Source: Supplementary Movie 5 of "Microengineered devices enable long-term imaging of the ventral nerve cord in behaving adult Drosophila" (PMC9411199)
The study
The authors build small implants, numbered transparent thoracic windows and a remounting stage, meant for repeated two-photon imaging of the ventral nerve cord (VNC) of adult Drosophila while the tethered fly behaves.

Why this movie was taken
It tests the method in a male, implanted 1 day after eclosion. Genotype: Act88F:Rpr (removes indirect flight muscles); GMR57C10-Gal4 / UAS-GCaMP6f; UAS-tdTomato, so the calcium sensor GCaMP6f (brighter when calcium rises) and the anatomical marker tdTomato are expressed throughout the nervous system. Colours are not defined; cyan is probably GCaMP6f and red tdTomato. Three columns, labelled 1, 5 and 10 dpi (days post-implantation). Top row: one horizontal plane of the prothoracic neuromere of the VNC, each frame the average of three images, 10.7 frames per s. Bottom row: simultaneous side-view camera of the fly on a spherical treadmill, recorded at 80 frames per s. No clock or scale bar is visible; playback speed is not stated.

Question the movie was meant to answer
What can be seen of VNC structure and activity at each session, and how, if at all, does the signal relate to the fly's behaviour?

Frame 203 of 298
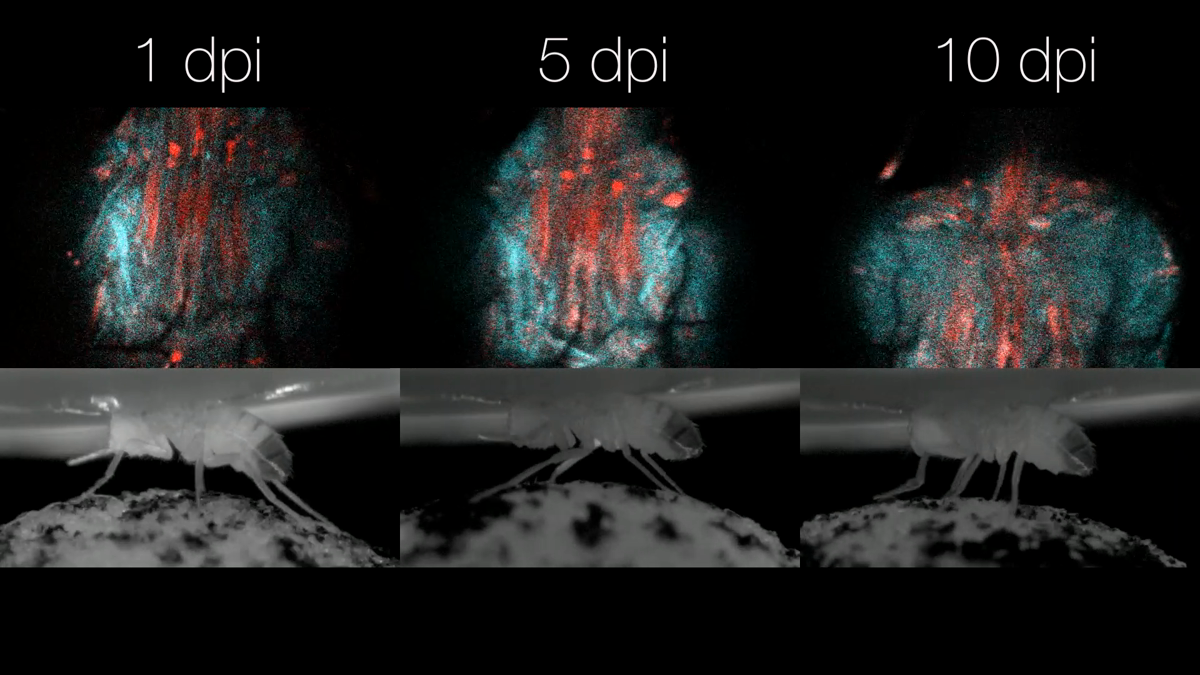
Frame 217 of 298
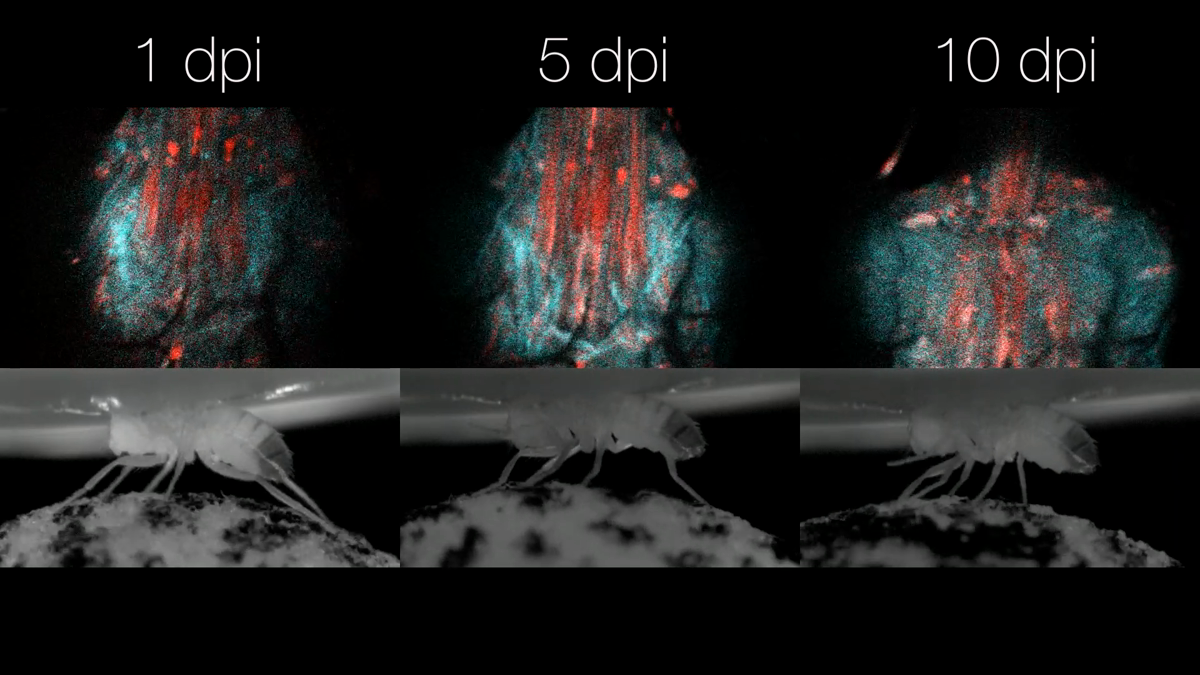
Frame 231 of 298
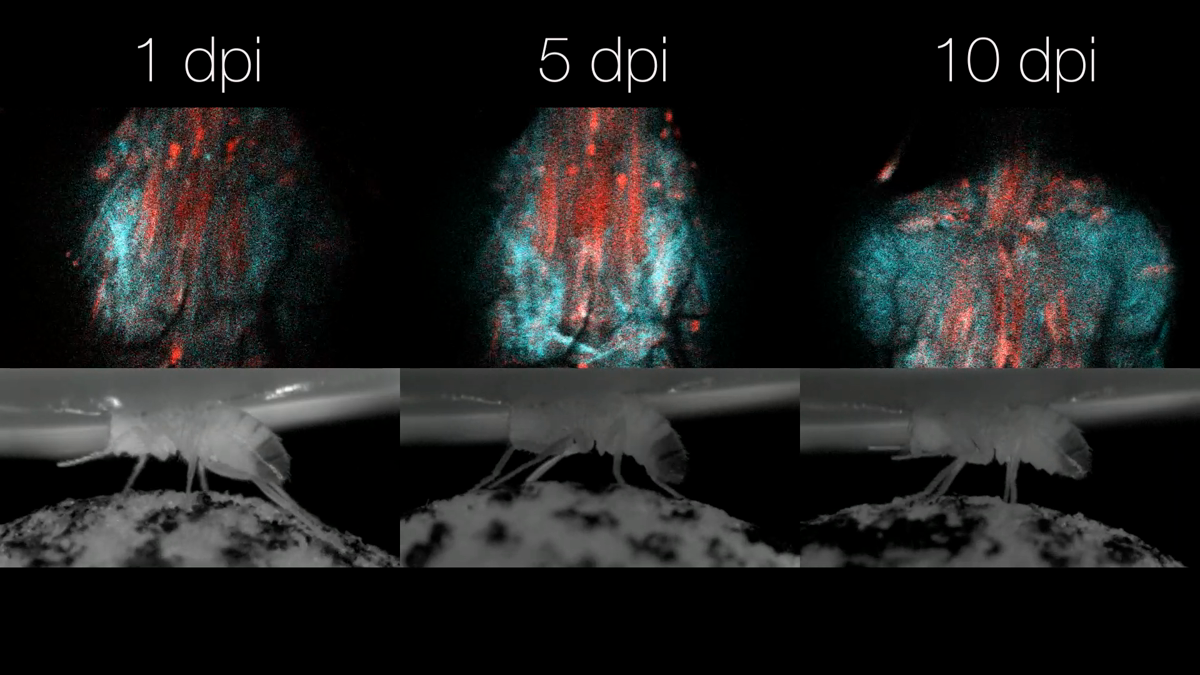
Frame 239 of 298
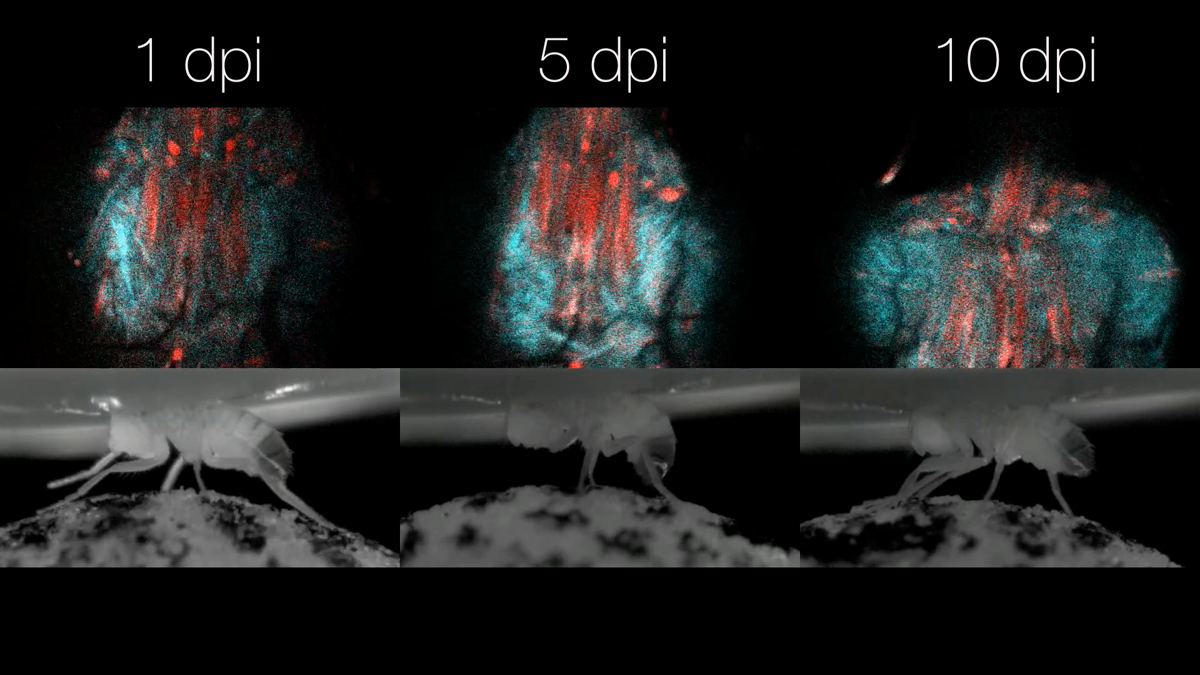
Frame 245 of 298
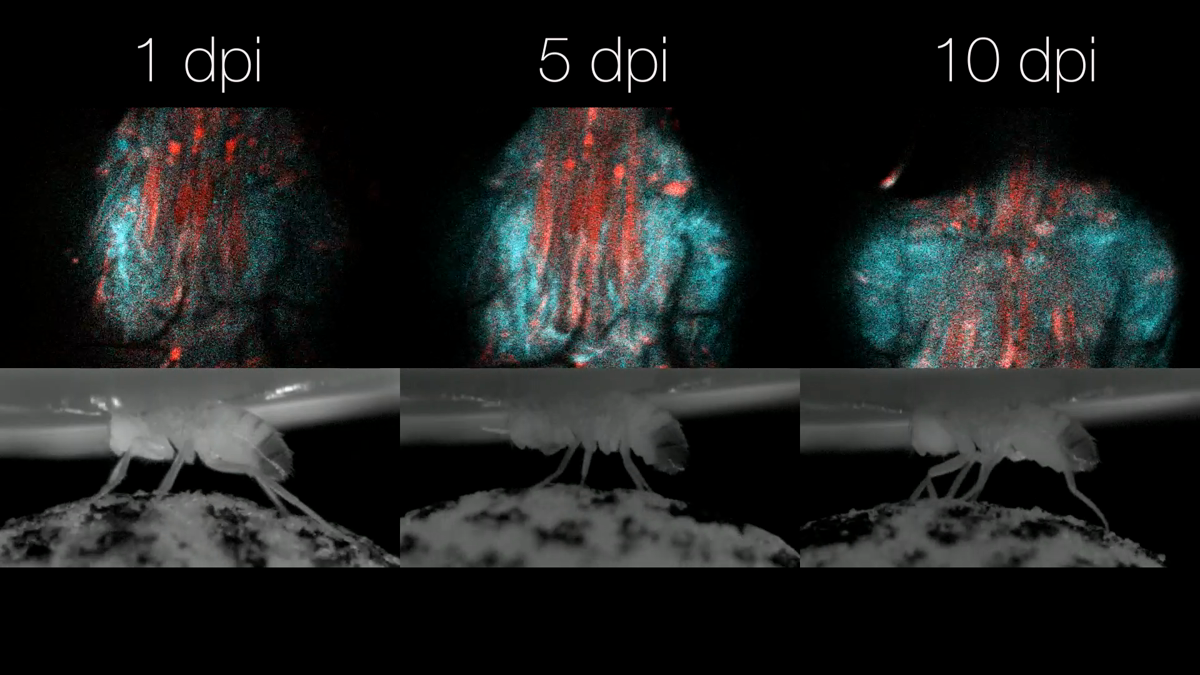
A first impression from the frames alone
Raised GCaMP6f outlasts walking and single foreleg lifts, suggesting a persistent state. Seen: GCaMP6f remains high while forelegs go up and down, through an abdominal curl, and from 247 while the ball is nearly still. The notes measure it at 28 percent above a tdTomato-matched earlier view (181 versus 298). The middle legs are often held stretched forward, as if bracing. Inference: the signal may report a lasting state rather than movements, such as arousal, a sustained backing or bracing command, or tonic load feedback from planted legs. Slow GCaMP6f decay is unlikely to account for several seconds alone, if the images are consecutive.

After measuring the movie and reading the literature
Nerve-cord glow stays up after one backward walk
In one recording of one male fly, a calcium signal in the rear of the front-leg nerve centre rose around the moment the fly began to walk backwards with its middle legs stretched forward, and it was still high over a second after the ball had almost stopped.

This report rests on one event, in one of three sessions of one male. It did not repeat: red-matched brightness at 10 dpi and 1 dpi stayed within the range of their own early images, and the one other movie opened showed nothing comparable. No recording here can identify the neurons or the cause.

Within that limit, the brighter signal at 5 dpi is real. After aligning images with the red anatomical channel, the GCaMP-to-tdTomato ratio late in the movie was 46% higher in left posterior prothoracic neuropil, 38% on the right, and about 25-30% in a crossing fibre and right oblique fibres; the longitudinal tracts did not change. Comparing late images with red-matched early ones gave 1.46 on the left, against at most 1.18 among early images. Six of seven raised regions showed a significant upward step; none of four others did.

The behaviour needs correcting. The middle legs swung forward at 197 and the ball began rolling backward at 200, so the fly was walking backward, not forward. The left posterior signal rose over those images. But two regions on the right stepped best at 189, before backing, when the cord was visibly deformed, and the lateral fibres joined at 241-245. This is a sequence of regional changes, not one state.

The signal does outlast movement. From 253 to 286 the ball barely moved and three regions stayed level or rose. That is about 1.3 s, shorter than the 'several seconds' first suggested, but too long for indicator decay alone. The signal also dipped at 247. Foreleg lifts, crudely indexed, did not predict it.

Its meaning is untested. Backing as such is not enough: only 3 of 15 tracked backward runs had a clear rise, all in this bout, though single-image runs may be tracking errors. Forward-held middle legs are not enough either, since they occurred earlier without the rise. A plain step fits best, but it was chosen after looking and any lasting change would fit. Posture, leg load, a backing command and an internal state cannot be separated.

The source paper calls this movie's activity related to forward walking and, in the text, legends and figures I looked at, does not plot it. The nearest work imaged the same region the same way and showed descending neurons active in backward walking; other work shows leg sensors and interneurons that stay active while a leg is held. The cautious reading is tonic drive and feedback during a backing-then-bracing posture, an instance of a known kind.

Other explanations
1. Slow internal state, such as arousal or a backing/bracing command outlasting movement. For: plain step fits better than movement (84% versus 41%); most single backward steps do not raise the signal; no decay at rest. Against: regions step at different times from 189 to 245; dip at 247; posture stays unusual throughout, so state and posture are inseparable; n = 1. About 0.25.

2. Focal shift or nerve-cord deformation. For: red pattern most distorted at 186-242 (similarity 0.96-0.98), which includes the earliest steps; one plane only. Against: red similarity about 0.99 for most images from 250, six of six raised regions tested keep mean matched-red excess above their null maximum, tracts flat. About 0.15 as main cause; probably contributes at 186-242.

3. GCaMP6f decay alone. Against: flat or rising for about 1.3 s of near stillness; PMC6197219 quotes half-decay of about 1 s for the slower GCaMP6s, and 6f is faster (established knowledge). About 0.05.

4. Bleaching, clipping, display rescaling or splicing. Against: local change, stable red, regular updates. About 0.05 together with anything else not considered.

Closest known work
Nearest, opened: PMC6197219. Same group and method: pan-neuronal GCaMP6s/tdTomato, horizontal prothoracic plane, regressed on walking and grooming; also MDNs active with brief backward walking and dMANs with pushing on the ball. Left as new: only one instance of a posterior prothoracic rise that stays up after a backward bout; I did not find it in the passages read.
PMC7710706 (opened): optogenetic MDN activation excites and inhibits many VNC neurons; cites sustained MDN calcium during backing. Differs: evoked, cell types.
PMC7752136 (opened): 13B-alpha neurons report tibia position tonically. Differs: imposed movements.
PMC13009157 (opened): coxal hair plates tonically active at anterior limits. Differs: sensory axons.
PMC10076225 (opened): ascending neurons encode behavioural states rather than joint angles; MANs pushing and backing. Differs: neck connective.
PMC11446846 (opened): brake neurons stiffen stance legs. Differs: identified neurons.
PMC9605690, PMC10168698: openings only.

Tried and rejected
Ball trackers in checks were unreliable or failed; a check replaces them but clips at +/-60 px and aliases fast steps, so direction at 1 dpi is unreadable and isolated negative steps elsewhere are doubtful; the 200-217 direction was also followed by eye on a landmark. One global state: rejected, onsets differ and two principal components are needed. Backward steps in general: rejected as sufficient, 3 of 15 runs. Middle legs forward alone: rejected as sufficient. Hind-leg index: no separation of epochs (0.57, 0.55, 0.55). Individual foreleg lifts: not supported, within a crude index. Replication at 10 dpi: failed the red-matched and circular-shift tests. Movie 4 ratios are not motion-corrected.

